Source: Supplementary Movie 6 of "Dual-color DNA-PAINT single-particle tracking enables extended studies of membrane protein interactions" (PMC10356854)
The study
The authors develop a labelling method for following single proteins in membranes. A DNA docking strand is attached to each protein, and short dye-carrying imager strands from solution bind it and leave again. Two docking-imager pairs with different sequences give two colours. They test it on artificial lipid bilayers and on living cells.

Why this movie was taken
It is part of the live-cell tests. A Jurkat T cell carries FKBP fusion proteins in its membrane, labelled with Cy3B and ATTO643 imagers. FKBP can be paired by an added ligand; the legend does not say whether any was added here. Green and magenta spots, with matching circles, are the two labels (in the paper's bilayer scheme magenta is Cy3B and green ATTO643; not restated here). Blue is an overlay for spots of both colours scored as moving together. The grey dashed line is not explained. Single-panel TIRF (only the layer next to the glass is lit), 100 ms exposure; the printed clock runs from 0 to about 100 s; replay 25 fps. Scale bar 5 µm.

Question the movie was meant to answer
How do single labelled proteins of the two colours behave on a living cell, do any move together, and for how long can they be followed?

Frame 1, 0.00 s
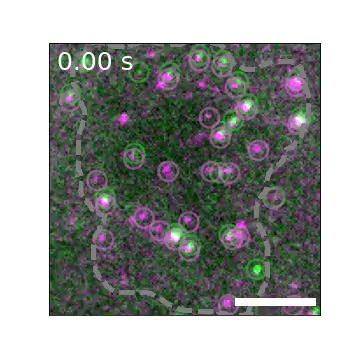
The Jurkat T cell rests on the glass with FKBP fusion proteins in its plasma membrane, each probably carrying a DNA docking strand on the outer face, where imagers in solution can reach it. Membrane proteins normally diffuse sideways in the lipid, slowed by crowding and the cortical cytoskeleton. A bivalent ligand can bridge two FKBPs so that they travel as a pair, but whether one is present here is unknown. Because imagers keep exchanging, a bleached dye can be replaced, so one protein might be followed far longer than with a fixed dye.

At the start, about thirty labelled proteins lie sparsely over the contact, mostly within the dashed line, which probably marks the cell's footprint: roughly 11 µm across its middle, plausible for a spread Jurkat cell. The darker background in parts of that area suggests that the cell keeps free imager away from the glass.

Some proteins carry only one label, probably Cy3B in most cases, while many sites show both. The ATTO643 circle is often shifted the same way, so channel misalignment or bleed-through could contribute. No pair is yet scored as moving together; overlap at one instant cannot separate a dimer from neighbours, and only shared motion can.

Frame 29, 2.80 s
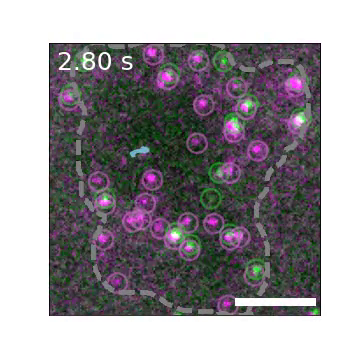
One Cy3B-ATTO643 pair is now scored as moving together: two FKBP fusions, present side by side from the start in the left-central footprint, drift about 1 µm toward the cell centre. Most of that path falls between about 0.8 and 1.4 s, and the pair then slows, probably through ordinary diffusion with brief confinement by the cortex. Shared motion favours a physical link over chance overlap, although it does not reveal whether a ligand bridges them. Bleed-through is a weaker explanation, since brighter Cy3B-only proteins show no ATTO643 partner.

By 2.80 s neither label is detected there and only the track remains. Imager departure, bleaching or missed faint spots could each explain this, so it is not evidence that the dimer separated.

Mobility varies: Cy3B-labelled proteins in the central footprint change position within fractions of a second, while many of the brightest two-label sites stay fixed. Those are probably trapped proteins or probe stuck to the glass, so overlap alone says little about dimers.

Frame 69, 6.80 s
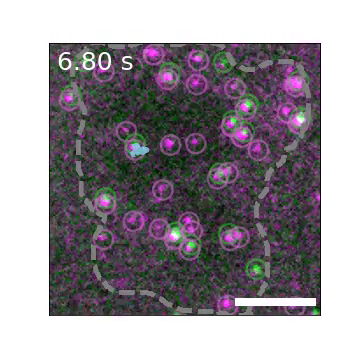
The tracked FKBP pair becomes detectable again within its earlier path, so its disappearance was most likely a gap in labelling or detection, not the pair leaving or separating. The gap is short: both labels are back by 3.0-3.2 s. ATTO643 is then alone until about 3.6 s, both are intermittent to about 4.2 s, and from 4.4 s they are mostly detected together, with another brief loss near 6.2 s. Imager exchange could produce such staggered returns, although faint spots crossing the detection threshold would look similar.

The pair now retraces its path within a patch about 1.2 µm long, ending near where it began. The earlier inward shift therefore looks like random diffusion rather than sustained transport, probably restricted by cortical actin or a contact with the glass.

In the right-central footprint, Cy3B is now detected beside a nearly stationary ATTO643 site that lacked its own Cy3B marker at 2.80 s. It could be a neighbour arriving or an imager binding; no shared motion is scored there. Many bright two-label sites remain fixed.

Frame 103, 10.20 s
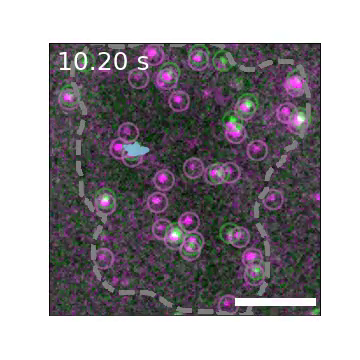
The tracked FKBP pair is still exploring the same small membrane region, but the region is wider than the earlier 1.2 µm. By 7.40 s its shared path extends about 0.5 µm toward the near cell edge, for roughly 1.7 µm in all, and by 8.00 s the pair is back inside it. This fits random diffusion within a loose barrier, perhaps cortical actin, better than directed transport.

A brighter Cy3B-only protein meets the pair without joining it. If it is one molecule, it arrives on the edge-facing side at about 7.0 s, overlaps the pair near 7.4 s, passes over its upper side by 8.0 s, and is back on the edge-facing side by 9.6-10.2 s. It skirts the pair for about 3 s without gaining an ATTO643 marker of its own, so proximity alone does not make a lasting pair. While the two overlap, the pair's own Cy3B and its path are less certain.

In the upper-right footprint, one of two neighbouring two-label sites shifts about 0.45 µm toward the other by 8.00 s, so not all bright sites are fixed. Elsewhere, near the lower-right border, a Cy3B-labelled protein appears at about 8.0 s and hovers within about 1 µm of a fixed ATTO643 site, slowed by local confinement or simply lingering there.

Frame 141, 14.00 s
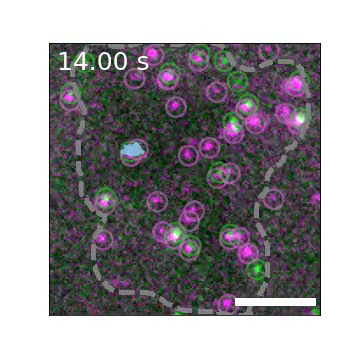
The tracked FKBP pair stays together, with both labels detected at most moments, and now keeps to the outer half of its small membrane region. Its overlay loses the inner tip by 14.00 s, so it probably shows only recent positions; its length should not be read as the full area explored. Continued joint motion makes chance overlap still less likely.

The pair has company: a second Cy3B marker overlaps it at about 12.4 s, and another lies against its inner side at 14.00 s. Whether this is one visitor or two cannot be told, and while it is so close, Cy3B detection alone no longer identifies the pair.

In the central footprint, Cy3B-only proteins shift by up to about 1 µm between glimpses, as expected for free diffusion, without gaining a comoving ATTO643 partner. The nearby ATTO643 site stays put, while its overlapping Cy3B is absent by 10.80 s and back by 14.00 s, through imager exchange, flickering detection or a passing neighbour.

Near the lower-right border, Cy3B is no longer detected on the ATTO643 site by 12.80 s. The neighbouring Cy3B protein is now about 1.2 µm away, so that association was probably just proximity.

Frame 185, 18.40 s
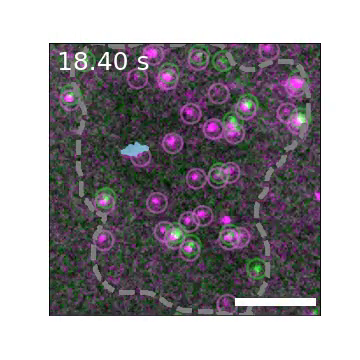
The tracked FKBP pair moves from the outer to the inner half of its small membrane region by about 15 s and lingers there, while a second Cy3B-labelled protein meets it. From about 14.2 to 16.6 s this visitor lies within about 0.5-1 µm of the pair, so two Cy3B markers are sometimes seen at once, and Cy3B seen without ATTO643, as at 14.80 s, could belong to either protein. By 17.2-17.6 s a bright Cy3B-labelled protein, probably the visitor, has moved on inward and is about 1.5 µm away. The pair does not follow, so this looks like a chance encounter of a few seconds, not a new bond.

ATTO643 is back by 15.0 s and is detected with Cy3B at most moments from 16.6 to 18.2 s. At 18.40 s it is missing again, with Cy3B marked about 0.4 µm to the side. The earlier return favours another labelling or detection gap, but this moment alone cannot exclude separation.

Near the lower-right border, the bright Cy3B-labelled protein, if the same molecule throughout, travels about 2 µm inward past a two-label site by 16.2 s, then slows. It acquires no ATTO643 partner, while the border ATTO643 site it once neighboured stays fixed. That supports proximity rather than binding, and shows freely diffusing and immobilised label coexisting in one membrane area.

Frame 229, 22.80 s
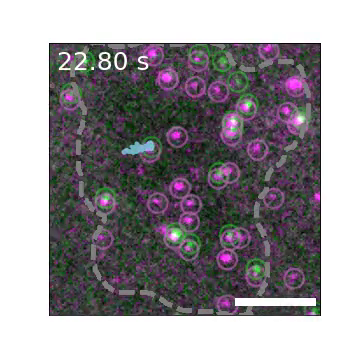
The tracked FKBP pair is still together: ATTO643 is detected beside Cy3B again by 19.20 s and at nearly every later moment, so its absence at 18.40 s was most likely another labelling or detection gap, not separation. The pair moves about 0.7 µm toward the cell centre by about 20 s, pushing the recent track about 0.35 µm beyond its earlier inner limit, and then stays near there to 22.80 s. Any confinement is therefore loose, or its boundary is shifting.

In the upper-right footprint, a bright Cy3B-labelled protein about 1.2 µm from a stationary ATTO643 site edges closer, and from 21.20 to 22.80 s Cy3B overlaps that site. It could have been captured there, but imager binding at the site as the wanderer was lost would look alike, and a fixed site cannot reveal shared motion.

Another bright Cy3B-labelled protein, if the same molecule throughout, skirts a lower-right two-label site and ends about 1.3 µm beyond it, without an ATTO643 partner: again an encounter without lasting association.

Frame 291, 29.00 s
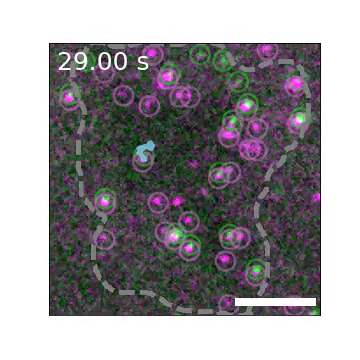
The tracked FKBP pair is still moving as a unit, and it has now left the narrow band it had been exploring. It backtracks about 0.6 µm toward the near cell edge by 24.80 s, turns sideways along the membrane by about another 0.6 µm by 26.80 s, then lingers. The change of direction argues further for diffusion over directed transport, and any cortical barrier is evidently passable or remodelling.

ATTO643 is detected without Cy3B at 23.80 and 28.00 s, and Cy3B returns after each gap. Earlier it was mostly ATTO643 that dropped out, so either label can vanish and come back, as expected from imager exchange, though missed faint spots would look similar. Two-label detection therefore now spans about 29 s, with interruptions.

In the right-central and upper-central footprint, Cy3B-labelled proteins lie about 0.4-0.5 µm apart at 29.00 s. These are probably chance encounters; any same-label dimers would escape two-colour scoring, so a single scored pair may undercount association.

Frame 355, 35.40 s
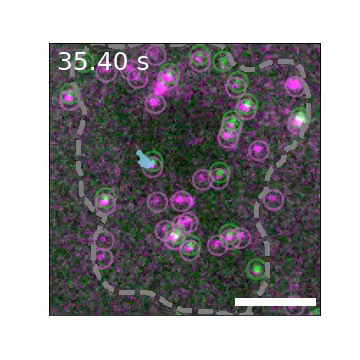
The tracked FKBP pair remains linked while it wanders further: after lingering for about 2 s, it shifts inward unevenly, ending about 0.6 µm closer to the cell centre. Cy3B is unmarked at 32.20 s but is back beside ATTO643 by 33.20 s, another gap in labelling or detection rather than separation. Two-label detection now spans about 35 s, still without visible directed transport.

The close Cy3B neighbours noted at 29.00 s do not form lasting pairs. The upper-central two are no longer recognisable as neighbours by 31.20 s. Cy3B-labelled proteins in the right-central footprint merge, come right beside a fixed two-label site around 32-33 s, and are apart from it by 34.40 s. This favours chance encounters, although label loss and swapped identities remain possible.

Several fixed ATTO643 sites gain or lose Cy3B without moving, including two in the upper footprint and one at the lower-right border. Imager exchange, flickering detection or passing neighbours could do this, so static overlap remains poor evidence of dimers.

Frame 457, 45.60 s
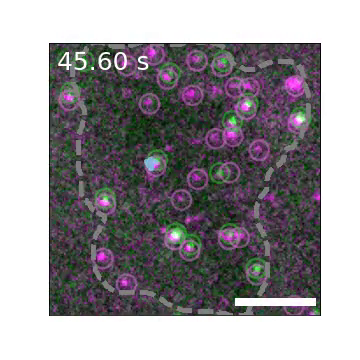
The tracked FKBP pair has slowed and is held in a small patch of membrane. Over about 10 s it ends only about 0.25 µm from where it started, and its recent track shrinks from an elongated path to a blob under 1 µm across. A temporary trap, such as a cortical actin corral or weak contact with the glass, is the likeliest cause, although a slow spell of diffusion could look similar. Both labels are detected at every moment examined, extending two-label detection to about 45 s, with the earlier gaps. A Cy3B-only protein is about 1 µm away at 42-44 s but is no longer marked there by 45.60 s; it does not visibly join.

In the upper-right footprint, a fixed ATTO643 site repeatedly loses and regains Cy3B every few seconds while its Cy3B neighbour persists. Near the lower-right border, Cy3B reappears on the fixed ATTO643 site from 44.00 s. Imager exchange or passing proteins could explain both; neither shows a new dimer.

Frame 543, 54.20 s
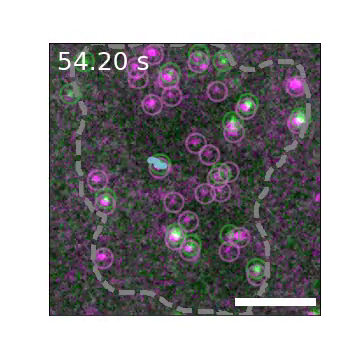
The tracked FKBP pair is still slow but is creeping rather than held in one place. It moves about 0.3 µm toward the cell centre by 48 s and a little further by about 52 s, ending about 0.5 µm from where it was at 45.60 s. Its compact recent track stretches to about 1 µm. A leaky trap, or one that itself drifts with the cortex, could explain this, although ordinary variation in diffusion could too. Both labels are detected at nearly every moment, extending two-label detection to about 54 s, with the earlier gaps.

In the central footprint, two Cy3B-labelled proteins nearly coincide at 48.40 s, separate by about 1.3 µm, then approach again to about 0.7 µm, if identities hold. That is too variable for a stable dimer.

In the upper-right footprint, one almost immobile ATTO643 site blinks: it gains and loses Cy3B every second or so, drops out only momentarily at 51.20 s, and from about 52 to 53.6 s shows ATTO643 alone. Repeated imager binding at an almost immobile docking strand is likely, but sticking to the glass and threshold flicker remain possible.

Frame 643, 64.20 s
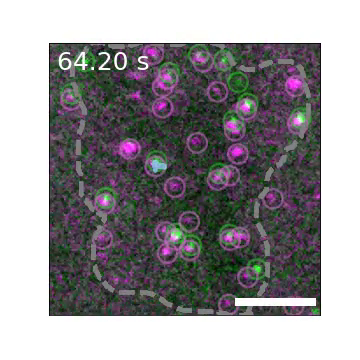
The tracked FKBP pair is now truly held. It slips back only about 0.25 µm toward the near cell edge, gradually until about 62 s, and otherwise stays in place through 64.20 s. Its recent track contracts to a compact patch under 1 µm across. It still jitters more than the immobile sites nearby, so it is probably not rigidly fixed. This prolonged hold favours a cortical corral or a flexible attachment to the glass or another structure over a brief slow spell of diffusion; actin-based corrals lasting far longer than 30 s are known from other cells (PMC5057110). Both labels are detected at nearly every moment, extending two-label detection to about 64 s, with the earlier gaps.

In the central footprint, one Cy3B-only site also stays almost still throughout, so immobility is not limited to two-label sites. A bright Cy3B-labelled protein nearby shifts about 1.3 µm between 62.40 and 64.20 s, if it is one molecule, showing that the surrounding membrane is not globally frozen.

In the upper-right footprint, ATTO643 alone repeatedly vanishes and returns at one place, probably through imager exchange at an immobile docking strand, although threshold flicker could contribute.

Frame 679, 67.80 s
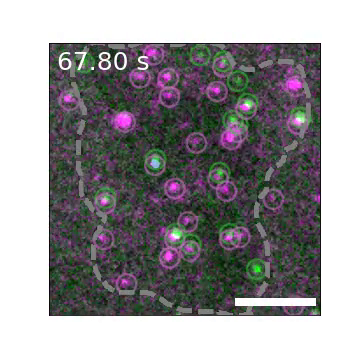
The tracked FKBP pair is still trapped: it shifts by no more than about 0.2 µm, and its recent track contracts to a spot about 0.5 µm across as older positions drop out. Both labels are detected at every moment examined, extending two-label detection to about 68 s, with the earlier gaps.

The surrounding membrane remains fluid. A very bright Cy3B-labelled protein beside the pair, if it is one molecule, goes undetected at 64.80 s, lies about 0.8 µm away by 65.40 s, pauses, then jumps about 1.5 µm between 66.60 and 67.20 s. Its brightness suggests several dyes, perhaps on a cluster. ATTO643 is marked on it off and on, at about 65.2, 66.4, 67.2 and 67.6 s. Because the second marker recurs as this protein moves, a passing neighbour is unlikely; bleed-through from its strong Cy3B signal is likeliest, but a real, poorly labelled partner cannot be excluded.

In the central footprint, a fixed ATTO643 site loses Cy3B at 66.00 s and regains it by 66.60 s, while its Cy3B neighbour drifts away, so their closeness was probably chance.

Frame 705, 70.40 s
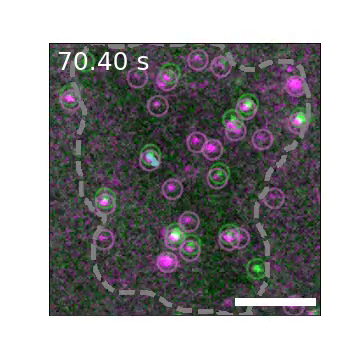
The tracked FKBP pair escapes its tight hold, and both labels move out together. It barely moves until about 69.2 s, then slides roughly 0.4 µm toward the near cell edge and upper footprint by 70.00 s and pauses. Cy3B and ATTO643 are both detected at every moment examined, so the shared displacement strengthens the case for a physical link. The trap was therefore reversible, like a cortical barrier that opens or a weak attachment that lets go. Two-label detection now spans about 70 s, with the earlier gaps.

The very bright Cy3B-labelled protein nearby lingers through 70.00 s, again marked with ATTO643 for a moment at 68.4 s, then is undetected by 70.40 s. Such abrupt loss weakens my suggestion of a multi-dye cluster, unless it jumped away or left the TIRF layer.

In the upper footprint, several nearly fixed sites flicker between Cy3B, ATTO643 and both, while the fixed central ATTO643 site lacks Cy3B from 69.20 to 70.00 s, then regains it. Imager exchange probably explains these changes, though passing proteins or threshold flicker could contribute.

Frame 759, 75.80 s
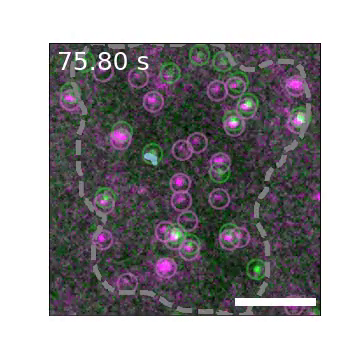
The tracked FKBP pair pauses again after leaving its trap, staying within about 0.2 µm of where it stopped. This looks like a hop between neighbouring confined patches rather than release into free diffusion. Cy3B is unmarked at 73.20 s and back beside ATTO643 by 74.00-74.80 s, then missing again at 75.80 s. Its return favours a labelling or detection gap, but the last absence is unresolved, so confirmed two-label detection reaches about 75 s.

In the central footprint, the fixed ATTO643 site carries unusually bright Cy3B at 73.20-74.00 s, which lies about 0.7 µm away by 75.80 s. A bright Cy3B-labelled protein from nearby probably passed over it without binding.

In the upper footprint, two nearly fixed sites go from Cy3B alone to ATTO643 alone, one alternating along the way, as expected if imagers exchange on co-located docking strands.

A very bright Cy3B-labelled protein about 2 µm from the pair, probably the one lost at 70.40 s, is back by 70.8 s, disappears from about 72 to 74 s, and returns. Whole-spot losses and recoveries like this could come from imager exchange or from brief departures from the TIRF layer. It is marked with ATTO643 only now and then, at about 71.4-71.6 s and again at 75.80 s, so bleed-through remains likely.

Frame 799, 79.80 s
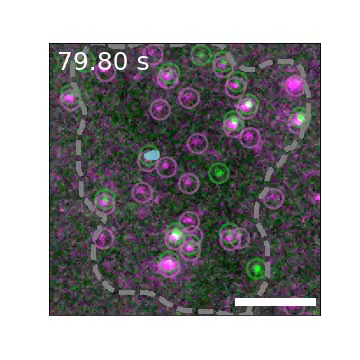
The tracked FKBP pair is still together and stays put: its ATTO643 position wavers by only about 0.15 µm and shows no clear net shift. ATTO643 is detected at every moment examined, whereas Cy3B comes and goes, seen several times between 76.2 and 77.4 s, at 78.40 s and again at 79.80 s. These returns indicate a labelling or detection gap, through imager exchange or threshold flicker, and extend two-label detection to about 80 s. Another Cy3B-labelled protein drifts along the inner side of the pair from about 77 to 79.8 s, coming within about 0.8 µm without joining. The recent track lengthens toward it at 77.8-79 s while ATTO643 does not move, so that extension may be the passer-by's signal rather than motion of the pair.

In the central footprint, the fixed ATTO643 site lacks Cy3B throughout while the neighbouring Cy3B protein wanders off toward the upper-right sites, supporting a chance encounter. In the upper footprint, one ATTO643-only site regains Cy3B by 76.40 s and keeps it, as expected for co-located docking strands.

The very bright Cy3B-labelled protein near the pair is undetected from 77.80 s. Near the lower border, another very bright Cy3B site dims and brightens, and ATTO643 is marked on it at 76.0 and 79.80 s but not in the dimmer moments between. That pattern makes bleed-through likelier than a real second label.

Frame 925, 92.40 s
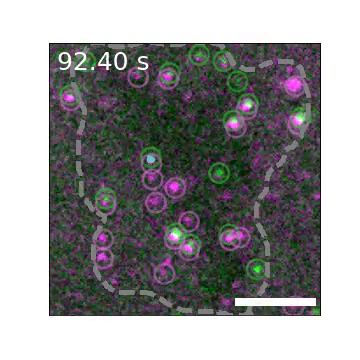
The tracked FKBP pair remains confined: ATTO643 stays within about 0.3 µm of where it was at 79.80 s, scattering by only about 0.1 µm along each direction. This is about as tight as its hold before the hop at 70 s, and it has lasted since that hop, so the pair seems to have moved from one confined patch into another, perhaps between cortical corrals or weak attachment sites. Its recent track shrinks to a spot about 0.5 µm across by 92.40 s as older positions drop out. Cy3B is unmarked at 86.00 s and back by 88.20 s, so two-label detection now spans about 92 s, with gaps. A Cy3B-only neighbour appears by 91.2 s about 1.1 µm away and has not joined.

Label turnover continues around it. The very bright lower Cy3B site, marked with ATTO643 only at some of its brightest moments, dims abruptly by 92.40 s; imager departure, bleaching or movement away could explain this. Two fixed sites just above it carry both labels almost throughout, steadier than the blinking pair, so they may hold several docking strands or probe stuck to the glass. Two nearly stationary Cy3B-only sites in the upper-central footprint vanish by 90.40 s, probably through imager loss.

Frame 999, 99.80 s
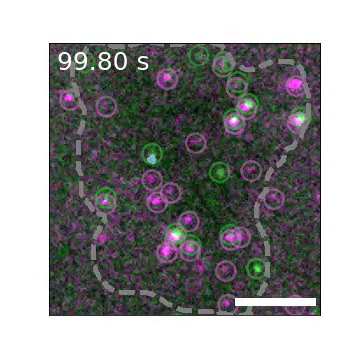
The tracked FKBP pair remains caught in its small patch to the end, but its last link is less certain. Cy3B is marked alone at 94.80 s and both labels return at 96.00 s. From then on Cy3B is not marked again: ATTO643 is alone at 97.20 s, neither is marked at 98.60 s, and ATTO643 alone is back at 99.80 s, about 0.3 µm from its 92.40 s position. This nearly 4 s without Cy3B is somewhat longer than any earlier gap. Those resolved, so imager exchange or missed faint spots are still likelier than separation, but the recording ends before this one does. Confirmed two-label detection reaches 96 s, with gaps, and ATTO643 nearly 100 s. A proximal Cy3B-only neighbour persists about 1.2-1.5 µm away without joining.

Near the lower border, very bright Cy3B reappears by about 93.2 s, roughly 1 s after it dimmed, favouring imager rebinding, though a passing protein could look alike. It creeps about 1 µm inward by 98.60 s, then dims beside a fixed two-label site. ATTO643 is marked on it at about 97.8 and 98.6 s, again only intermittently, so bleed-through remains likely.

Two upper-right ATTO643 sites end with Cy3B overlapping them, again probably imager exchange. Across the recording, only one convincing comoving pair is seen.

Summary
FKBP fusion proteins diffuse in the Jurkat plasma membrane, and exchanging imagers make each intermittently visible. About 28-33 Cy3B sites are marked early (0 and 10 s) and 25-28 late (90 and 99.8 s), so labelling is largely sustained, with a modest fall, as imager replacement would predict.

In the footprint, some Cy3B-only proteins move 1 µm or more within seconds, but other Cy3B-only sites and many two-label sites stay fixed, probably trapped proteins or probe on glass. One Cy3B-ATTO643 pair moves together. It wanders until about 35 s, briefly meeting Cy3B-only proteins at 7-10 s and 14-17 s without joining them. It then slows, creeping inward until about 52 s, and is held until about 69 s. It hops about 0.4 µm by 70.00 s and is confined in the new place to the end. Its mean squared displacement over 1 s falls from about 0.1-0.15 µm² in the first 36 s to about 0.01-0.02 µm² after 52 s, against 0.001-0.004 µm² at fixed sites. Stage drift cannot explain this, because the fixed sites stay within a few hundredths of a micrometre. Either label can vanish and return, most likely through imager exchange or missed faint spots.

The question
The movie answers partly. It shows that mobile and immobile labelled proteins share one membrane, and that one pair comoves; the authors' legend calls it an FKBP dimer observable for over a minute. The pair's trajectory and the joint hop at 69.2-70.00 s are the strongest evidence. ATTO643 also persists there while Cy3B is missing, which argues against bleed-through. Both labels are marked in roughly 70% of frames sampled every 0.2 s, usually with gaps under 3 s, until 96 s; ATTO643 is seen to 99.80 s. Following therefore lasts essentially the whole recording for this pair, but its identity is least secure around 14-17 s, when another Cy3B-labelled protein lies almost on top of it. Many Cy3B-only proteins are lost sooner or cannot be identified reliably. Fixed overlap does not demonstrate dimers. The movie cannot show whether ligand caused the pairing, how common pairs are, how long they normally last, or whether the final 4 s without Cy3B is a gap or a separation.

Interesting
The pair goes from wandering to confined, and hops once between confined places. Even when held it jitters more than the fixed sites, so a corral or flexible tether fits better than rigid sticking, although its fainter spots are also located less precisely. Actin corrals outlasting 30 s are known in other cells (PMC5057110). I am fairly sure of the slowing and unsure of the cause. Depolymerising actin, or imaging on a supported bilayer, should shorten or abolish corral-based holds.

The pair seems slower than Cy3B-only neighbours: it ends about 1 µm from its start after 100 s, whereas some neighbours, if correctly identified, shift over 1 µm within 2 s. Because the same pair is about ten times more mobile early than late, pairing alone cannot set its speed. Slow pairs are also easier to track, and there is only one. Diffusion could be compared for many pairs and monomers, with and without bivalent ligand.

More than four-fifths of ATTO643 markers fall on about fifteen fixed sites, and most of the rest lie on the pair or close to those sites, whereas mobile proteins mostly show Cy3B only. Two very bright Cy3B spots carry ATTO643 intermittently, probably by bleed-through. Some fixed two-label sites hardly ever blink, unlike the pair, which suggests several docking strands or stuck probe. Sparse or dim ATTO643 labelling could hide mobile dimers. I am fairly sure of the pattern, not its cause. Swapping dyes, imaging cell-free glass, and labelling cells without FKBP would distinguish these.

